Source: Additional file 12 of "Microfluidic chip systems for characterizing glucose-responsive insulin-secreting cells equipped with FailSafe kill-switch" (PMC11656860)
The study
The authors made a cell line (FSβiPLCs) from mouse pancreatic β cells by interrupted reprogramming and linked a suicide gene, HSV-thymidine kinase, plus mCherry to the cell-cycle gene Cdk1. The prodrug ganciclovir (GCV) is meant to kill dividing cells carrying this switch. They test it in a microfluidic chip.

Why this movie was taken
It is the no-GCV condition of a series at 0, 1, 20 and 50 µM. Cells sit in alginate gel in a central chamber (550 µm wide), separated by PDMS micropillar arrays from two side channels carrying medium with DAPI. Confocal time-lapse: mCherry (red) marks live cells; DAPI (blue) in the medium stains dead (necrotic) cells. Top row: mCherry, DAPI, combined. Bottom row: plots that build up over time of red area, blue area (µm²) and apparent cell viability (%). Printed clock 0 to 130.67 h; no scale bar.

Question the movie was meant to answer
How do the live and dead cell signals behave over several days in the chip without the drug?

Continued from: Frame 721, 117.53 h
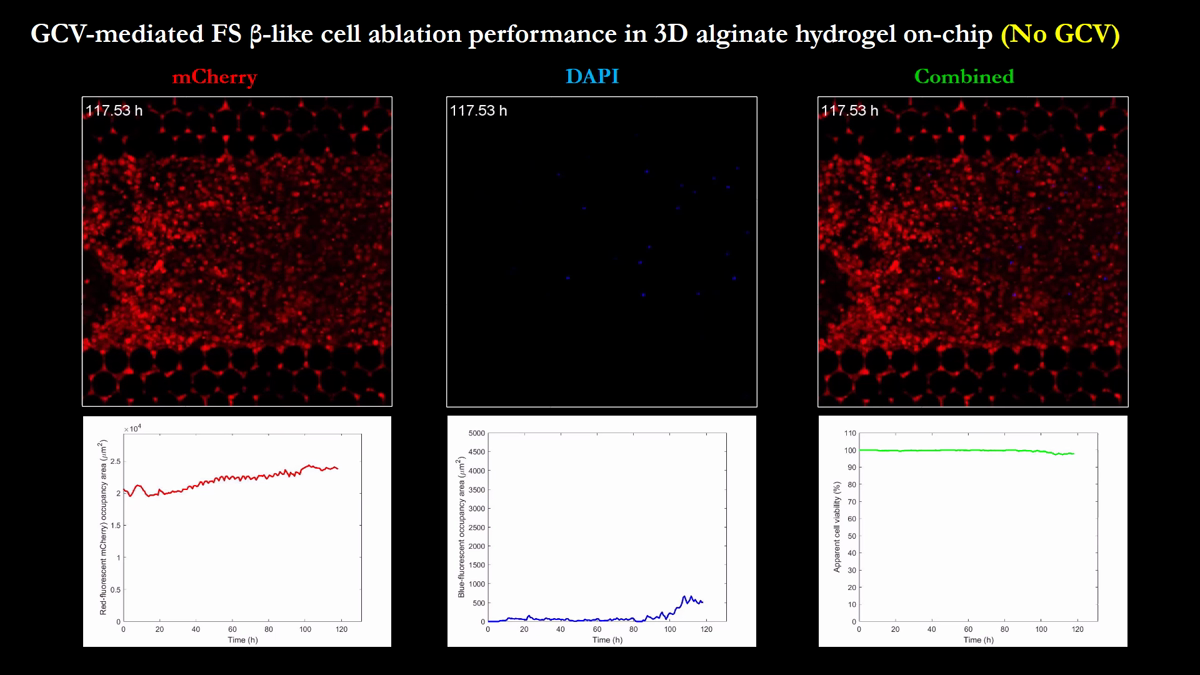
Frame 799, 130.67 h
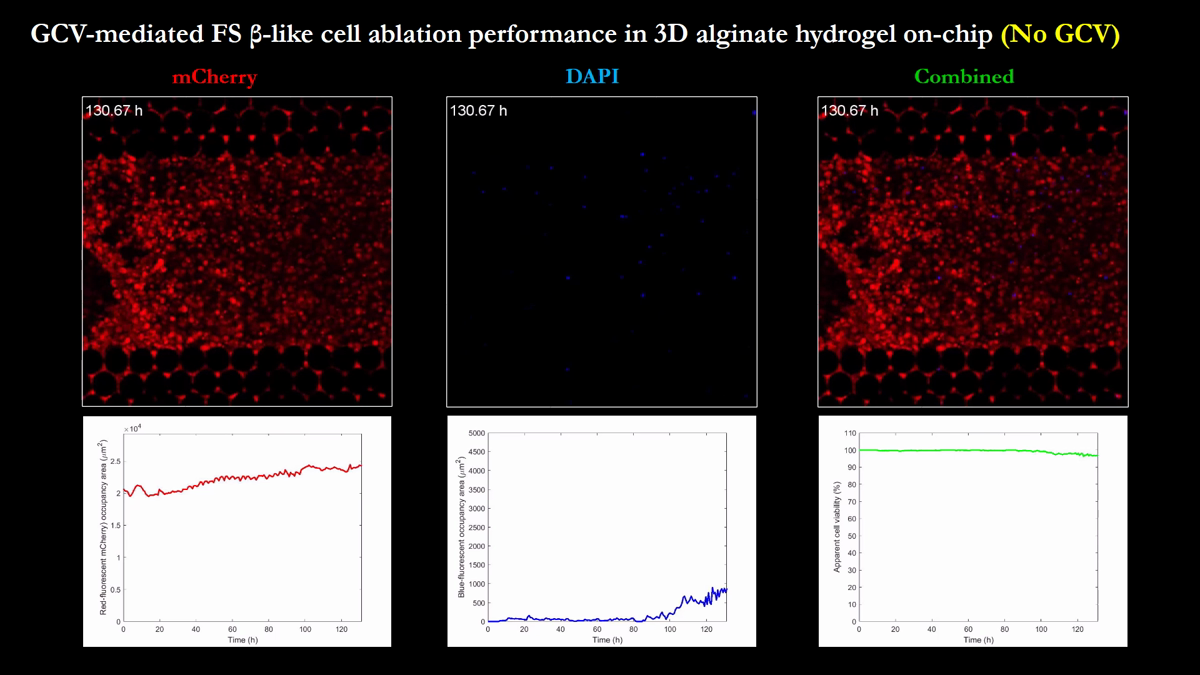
The FSβiPLCs end the run as a largely intact population with a rising background of membrane rupture. DAPI area climbs from about 500 to 800-900 µm², mostly in a step near 121-124 h, and visible nuclei rise from about 18 to more than 40. The mCherry area hovers near 2.4 × 10⁴ µm², ending nearly a fifth above its start, so visible death costs little live signal. That gain is in faint, widespread signal: the area of brightest mCherry has roughly halved since 10 h, so it does not show more strongly cycling cells.

Death is one-sided. About two-thirds of the nuclei within the chamber now lie in the third nearest one channel, where only about a third of mCherry-positive cells sit, and a few lie in the pillar arrays. Death so close to the medium argues against diffusion limits as its main cause. Something reaching cells from that channel, such as flow stress or medium change, could contribute, or DAPI may simply enter better there. Several nuclei persist for hours, as trapped dead cells should.

Cells beside the cell-poor pocket stop advancing. Viability ends near 97%. Without GCV, the kill-switch cells thus survive over five days, with a small, late death background against which the drug runs must be judged.

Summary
FSβiPLCs live in alginate fed by diffusion from two side channels. Their Cdk1-linked mCherry reports current or recent cycling, while DAPI enters nuclei only after membranes rupture. Without GCV, the thymidine kinase has no prodrug to activate.

Until about 30 h, the population roughly held steady, with mCherry area wavering around 2 × 10⁴ µm². It then rose slowly to about 2.25 × 10⁴ by 55 h, paused until about 78 h, and reached about 2.4 × 10⁴ near 100 h before levelling off. The rise reflects faint signal spreading, in the pillar gaps and along a dense border that advanced about 50 µm into a cell-poor pocket. The brightest signal roughly halved from 10 h, and the sparser region dimmed. Slow division is plausible locally, but spreading, swelling or focus could contribute, since no division was resolved.

From about 14 h to 20 h the gel carried the sparser cells sideways by up to about 20 µm, then partly back. Membrane rupture stayed negligible until about 86 h. DAPI area then rose to about 650 µm² by 108 h and 800-900 µm² by the end. Viability fell only from about 100% to 97%.

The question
Without drug, the live signal persists and its plotted area rises nearly a fifth over 130.67 h, while the dead signal stays near zero for 3.5 days and then climbs to a small late background. The movie answers this clearly for the two plotted signals: the 17.52 and 67.89 h frames show little death, 100.74 h shows its onset, and 130.67 h shows more than 40 DAPI nuclei beside abundant mCherry. In the paper's companion comparison, viability ends near 53%, 20% and 15% at 1, 20 and 50 µM GCV, so this background is small.

It answers only partly for the cells themselves. Area is not a cell count, reporter brightness and area move in opposite directions, dim living cells may go unmeasured, and dead nuclei fade after hours to a day or more. "Apparent viability" is therefore approximate. Absolute areas should not be compared between runs without care: the 50 µM plots use an axis ten times larger although their field is sparser.

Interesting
1. Late DAPI-positive nuclei are unevenly placed. At the end about two-thirds of those in the chamber lie in the third nearest one channel, and few lie among the densest cells. Neighbour contact may protect cells, as gap-junction connexin-36 does in other β cells (PMC3559396), dense tissue may hide DAPI, or dye and stress may arrive unequally. Confidence: moderate for the pattern, low for the cause. Test: swap the channel inlets, vary loading density, and stain sections for cleaved caspase-3 and hypoxia.

2. Dense cells slowly close the large cell-poor pocket, halving its area between about 46 and 117 h while the original cluster thins. Division may push the border outward, or cells may spread or the gel creep. Confidence: high for the advance, low for its cause. Test: z-stacks with embedded beads, EdU labelling, and a myosin inhibitor.

3. Reporter brightness diverges: it falls by about a quarter or more in the sparser region but rises in the dense border and pillar gaps. Cycling may persist where cells are packed or near medium, or packing and blur may add light. Confidence: moderate for the pattern, low for cycling. Test: EdU or Ki67 staining against mCherry level, with a bleaching control.

